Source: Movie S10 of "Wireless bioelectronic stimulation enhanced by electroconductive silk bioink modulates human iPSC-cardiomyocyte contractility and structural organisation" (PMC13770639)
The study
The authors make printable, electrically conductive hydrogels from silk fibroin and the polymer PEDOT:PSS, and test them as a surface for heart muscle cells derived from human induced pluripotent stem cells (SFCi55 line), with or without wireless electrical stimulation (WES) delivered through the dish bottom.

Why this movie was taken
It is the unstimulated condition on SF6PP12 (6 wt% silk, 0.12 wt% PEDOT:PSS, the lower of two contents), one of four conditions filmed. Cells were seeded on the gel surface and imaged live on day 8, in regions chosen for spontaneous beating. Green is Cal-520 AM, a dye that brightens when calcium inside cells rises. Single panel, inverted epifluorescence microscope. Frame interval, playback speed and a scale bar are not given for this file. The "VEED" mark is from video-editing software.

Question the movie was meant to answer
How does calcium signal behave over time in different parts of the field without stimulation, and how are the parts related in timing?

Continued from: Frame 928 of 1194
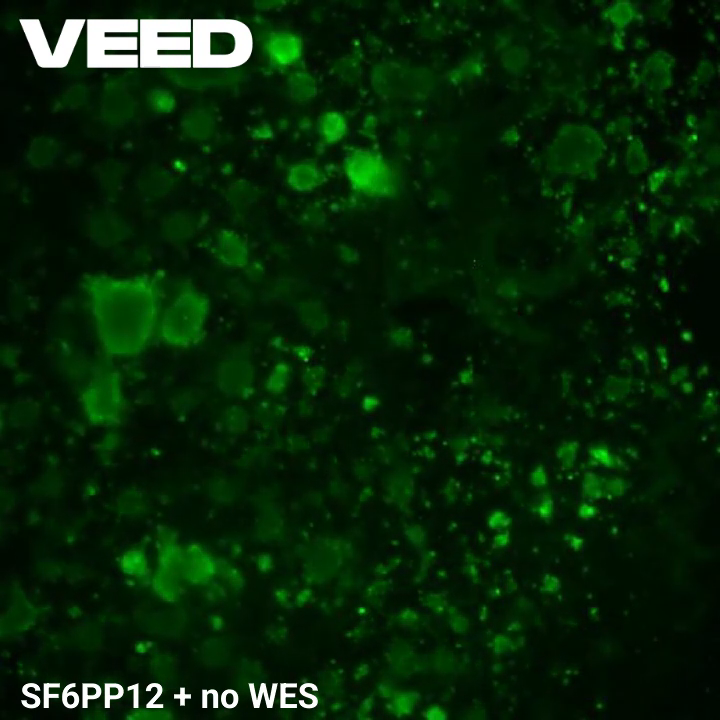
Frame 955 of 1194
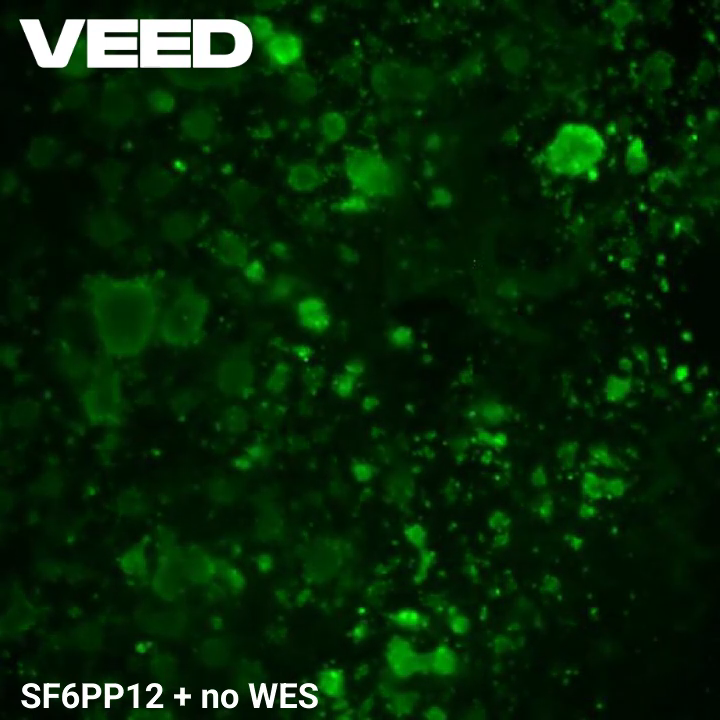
Many cells in the middle and lower part of the field start transients in this short interval, yet they still switch on one after another. An elongated cell above the bottom pair brightens first, with a rounder one at its upper end, and the bottom pair with the small cell touching it from above rises together a few frames later. Cells nearer the middle follow, including the upper-centre cell's lowest former partner and its locked row. This loose upward order could be slow spread through weakly coupled, dim cells. However, the elongated cell and the bottom pair were tens of frames apart in some earlier rounds, so their close timing now is probably chance, and no single front is visible. Contact inside the bottom group is a different matter: it has fired together in every round.

The elongated cell just below the upper-centre cell fires after it, at a longer delay than before, so any coupling there is loose. The upper-right cell rises as quickly as in its earlier firings, and its small right-hand neighbour follows about 10 frames later, on its own steady interval, which adds little support for contact between them. The upper-centre cell, left trio and most of the lower-left clump clear their calcium.

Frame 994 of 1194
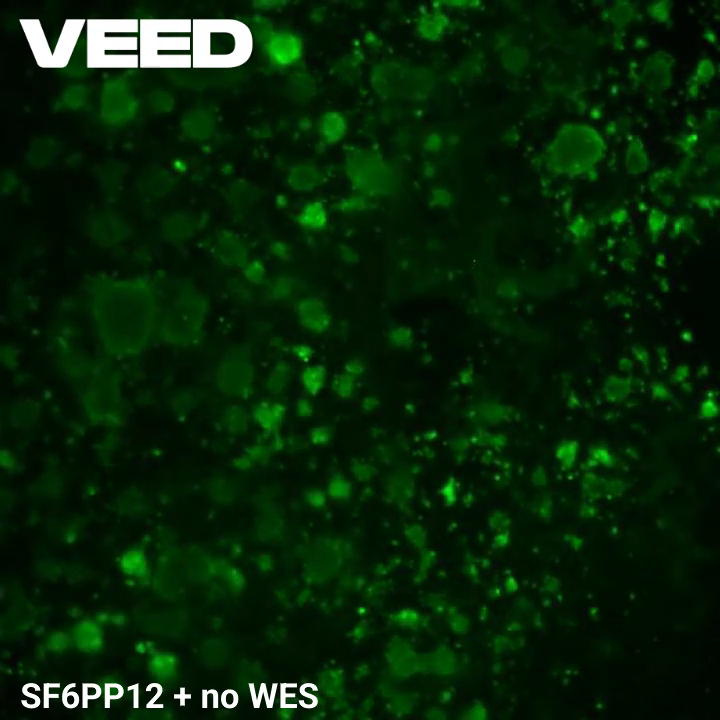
The cells that fired in the last round now clear their calcium while a different set takes over, so activity keeps changing hands without a field-wide beat. The upper-centre cell and the bottom pair decay gradually, and the left trio sinks further toward rest. The upper-right cell is already falling after its small right-hand neighbour reaches its peak, and the large cell recovers over several sampling steps, again fitting slow SERCA and exchanger removal.

The small cell below the upper-centre cell's left neighbour brightens over about two steps while the upper-centre cell is still decaying. It led that cell in an earlier round, so it is not a fixed trigger for it. Small cells below the upper-right cell also fire as that cell recovers; delayed recruitment and independent pacing both remain possible.

Later, the round cell below the large top-left cell fires, without that larger neighbour, so their near-joint firing last time does not repeat. The lower-left clump's left member then rises alone, at about the same time as cells below it, while the clump's centre stays low. The round cell above the upper-centre cell fires last, again out of phase with it.

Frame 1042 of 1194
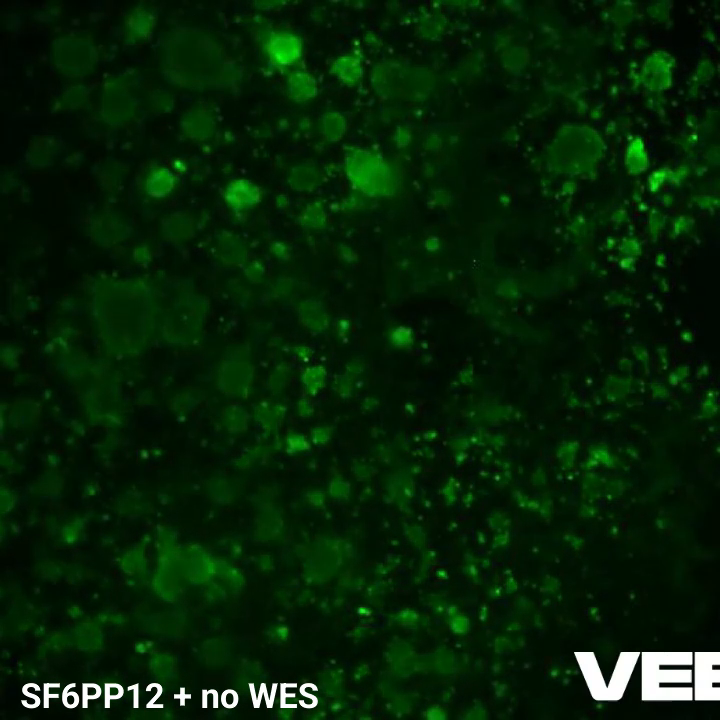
The cells start a new round in which distant groups happen to fire together while close neighbours do not. The upper-centre cell, low at first, fires abruptly midway, peaks a step later and starts a slow decay. Its last three firings are about 90 to 115 frames apart, so it probably paces itself, roughly three times as fast as the left trio, which stays at rest. The round cell above it peaked about two steps earlier and its small left-hand neighbour stays dim, again arguing against tight coupling.

The lower-left clump's central members rise jointly in the same step as the upper-centre cell, after their left member has faded. No lit path connects the two places, so chance is likely. Two round cells left of the upper-centre cell then light one after another, fitting slow spread or independent pacing. The upper-right cell's small right-hand neighbour fires late without recruiting it. Cells newly visible at the top left were covered by the logo, not newly active.

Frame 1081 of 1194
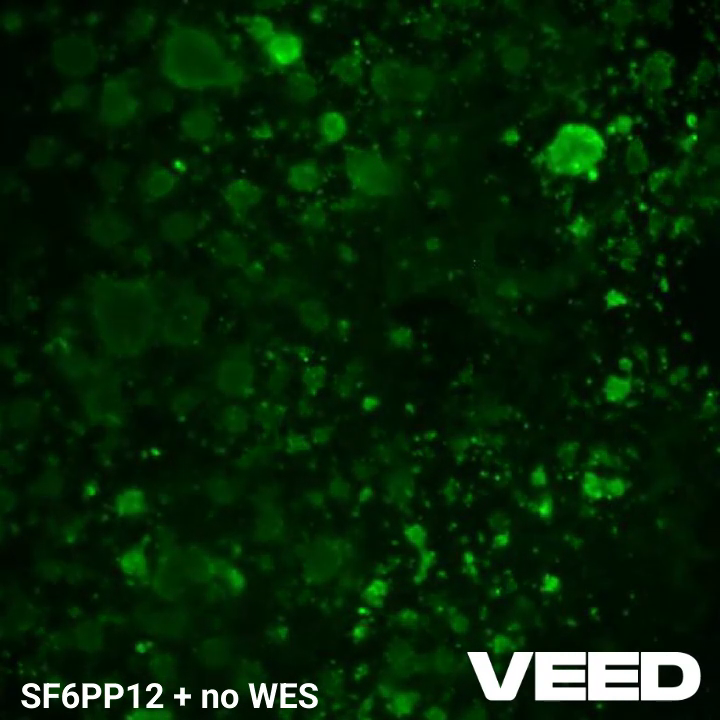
The cells produce the clearest spatial sequence yet, as scattered small groups toward the lower right switch on from the bottom upward. Cells near the bottom edge brighten first, followed over about 20 frames by the elongated cell above them and a touching pair that rises together. The large upper-right cell fires at about the same time as that pair and peaks at the end. Slow recruitment through weakly coupled, dim cells could explain this, but orders about this strong also arise by chance among cells with separate rhythms. Some small cells beside the upper-right cell light before it does, so a single travelling front is not established. That large cell last fired about 130 frames ago, within its usual range of intervals, so its own pacing may suffice. Its right-hand neighbour had already faded, again out of step with it.

The lower-left clump's centre clears calcium as its left member rises. The cell just above lights about 20 frames after that member, the reverse of their last order, as expected if it does not trigger it. The top-left cell fires and decays independently, while the left trio rests.

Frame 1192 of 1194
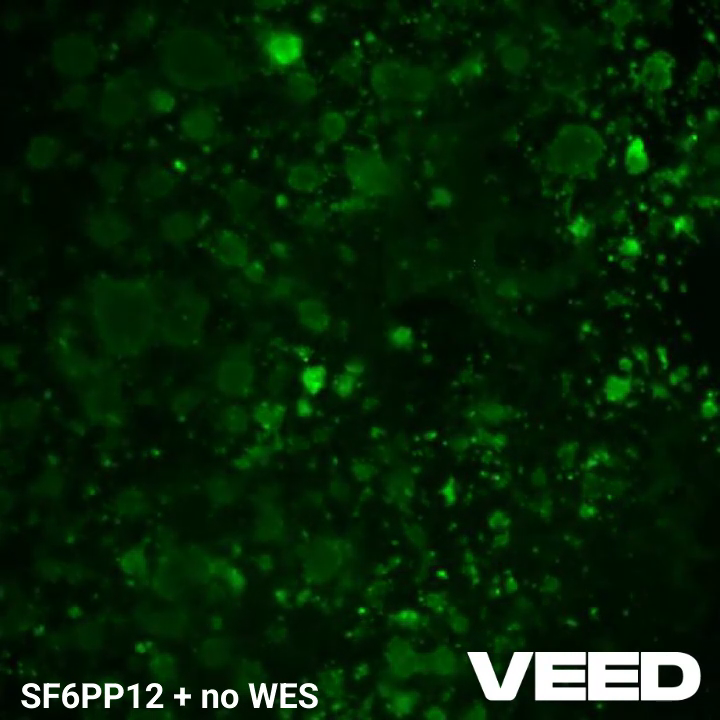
The cells end the movie as they began it, in local, staggered rounds. The upper-centre cell fires about 88 frames after its last firing, its most common interval. Its small left neighbour leads by about 18 frames and the elongated cell below follows by about 16. Neither keeps a constant delay, and their own intervals average about 150 and 200 frames, so this order is probably rhythms crossing rather than loose coupling. Former partners to its lower left also light over successive steps, with the lowest again firing as one row with the small cells touching it.

Low in the field, small cells brighten, the bottom pair rises together with the cell touching it from above, and cells nearer the middle follow. This resembles the earlier upward orders, but over the whole lower field the time of firing shows no relation to height in this round, and the cells that follow the pair now were tens of frames off in some earlier rounds. Independent pacing is the simpler reading.

The lower-left clump's centre fires first, its left member later. The upper-right cell recovers while its small right neighbour fires twice. The left trio stays quiet; its roughly 320-frame rhythm predicts its next firing after the movie ends. No field-wide beat appeared.

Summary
These iPSC-derived cardiomyocytes act as many small, self-paced oscillators, not one beating sheet. Calcium climbs from 10 to 90% of peak in about 10 to 18 frames and falls to a third over about 20 to 45, fitting rapid release followed by slower clearance. The machinery itself (ryanodine receptors, SERCA, the sodium-calcium exchanger) is known from other work and not tested here. Several large cells also draw in their edges by about 2 to 7% as calcium rises and relax afterwards, so these transients probably drive contraction.

Each unit keeps its own interval: about 88 frames for the upper-centre cell, stretching to 114 at times, 108 to 164 for the upper-right cell, about 74 for its small neighbour and 320 for the left trio. Touching members fire within about four frames of each other in every round: the trio, the bottom pair with the cell above it, the centre of the lower-left clump, and a row of three small cells below the upper-centre cell. Upward sequences around frames 955, 1081 and 1192 are no more than independent rhythms could give. The momentary brightening of the whole field near frame 449 is an imaging or display jump. Without a frame interval, these rhythms cannot be converted to beat rates.

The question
The movie answers most of this. Without stimulation, calcium rises and falls repeatedly across the field, and the number of units starting at any moment matches independent, unrelated timing. Coordination reaches only as far as small groups that mostly touch. Nearby cells without such locking drift past each other: the upper-centre cell's left neighbour is dim at 433 while that cell is bright, yet both are bright at 631. The same measurement does find a field-wide flash in the stimulated film of the higher-PEDOT:PSS gel, so it would have shown one here. One field per condition cannot separate PEDOT:PSS, WES and cell contact. In other work, separate beating heart cells matched rhythms after contact formed (PMC517946), and iPSC-derived cells often couple poorly (PMC13271624).

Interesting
1. The left trio fires as one, every 320 frames, yet its calcium rises as fast as in quicker cells and its largest member contracts by 4 to 5%. It is therefore probably a coupled group with a slow pacemaker and not non-muscle cells. The joint firing is clear; the period rests on two intervals. Troponin staining afterwards and gap-junction blockade would help.

2. The lower-left clump holds two rhythms side by side. Its centre fires as a unit about every 105 frames, its left member about every 70, in either order and with no steady delay. A missing or blocked contact between them is likely; a weak one is not excluded. Connexin-43 staining and dye transfer between members would test it.

3. Shortening is small, and it fades as calcium falls. The cells may be immature or restrained by the gel. The movement itself is fairly sure in the trio, where spots on the cell edge move inward and return; the percentages are less so, because brightness changes blur the edges. Simultaneous brightfield tracking would test it, with caffeine and L-type channel block to identify the calcium source.

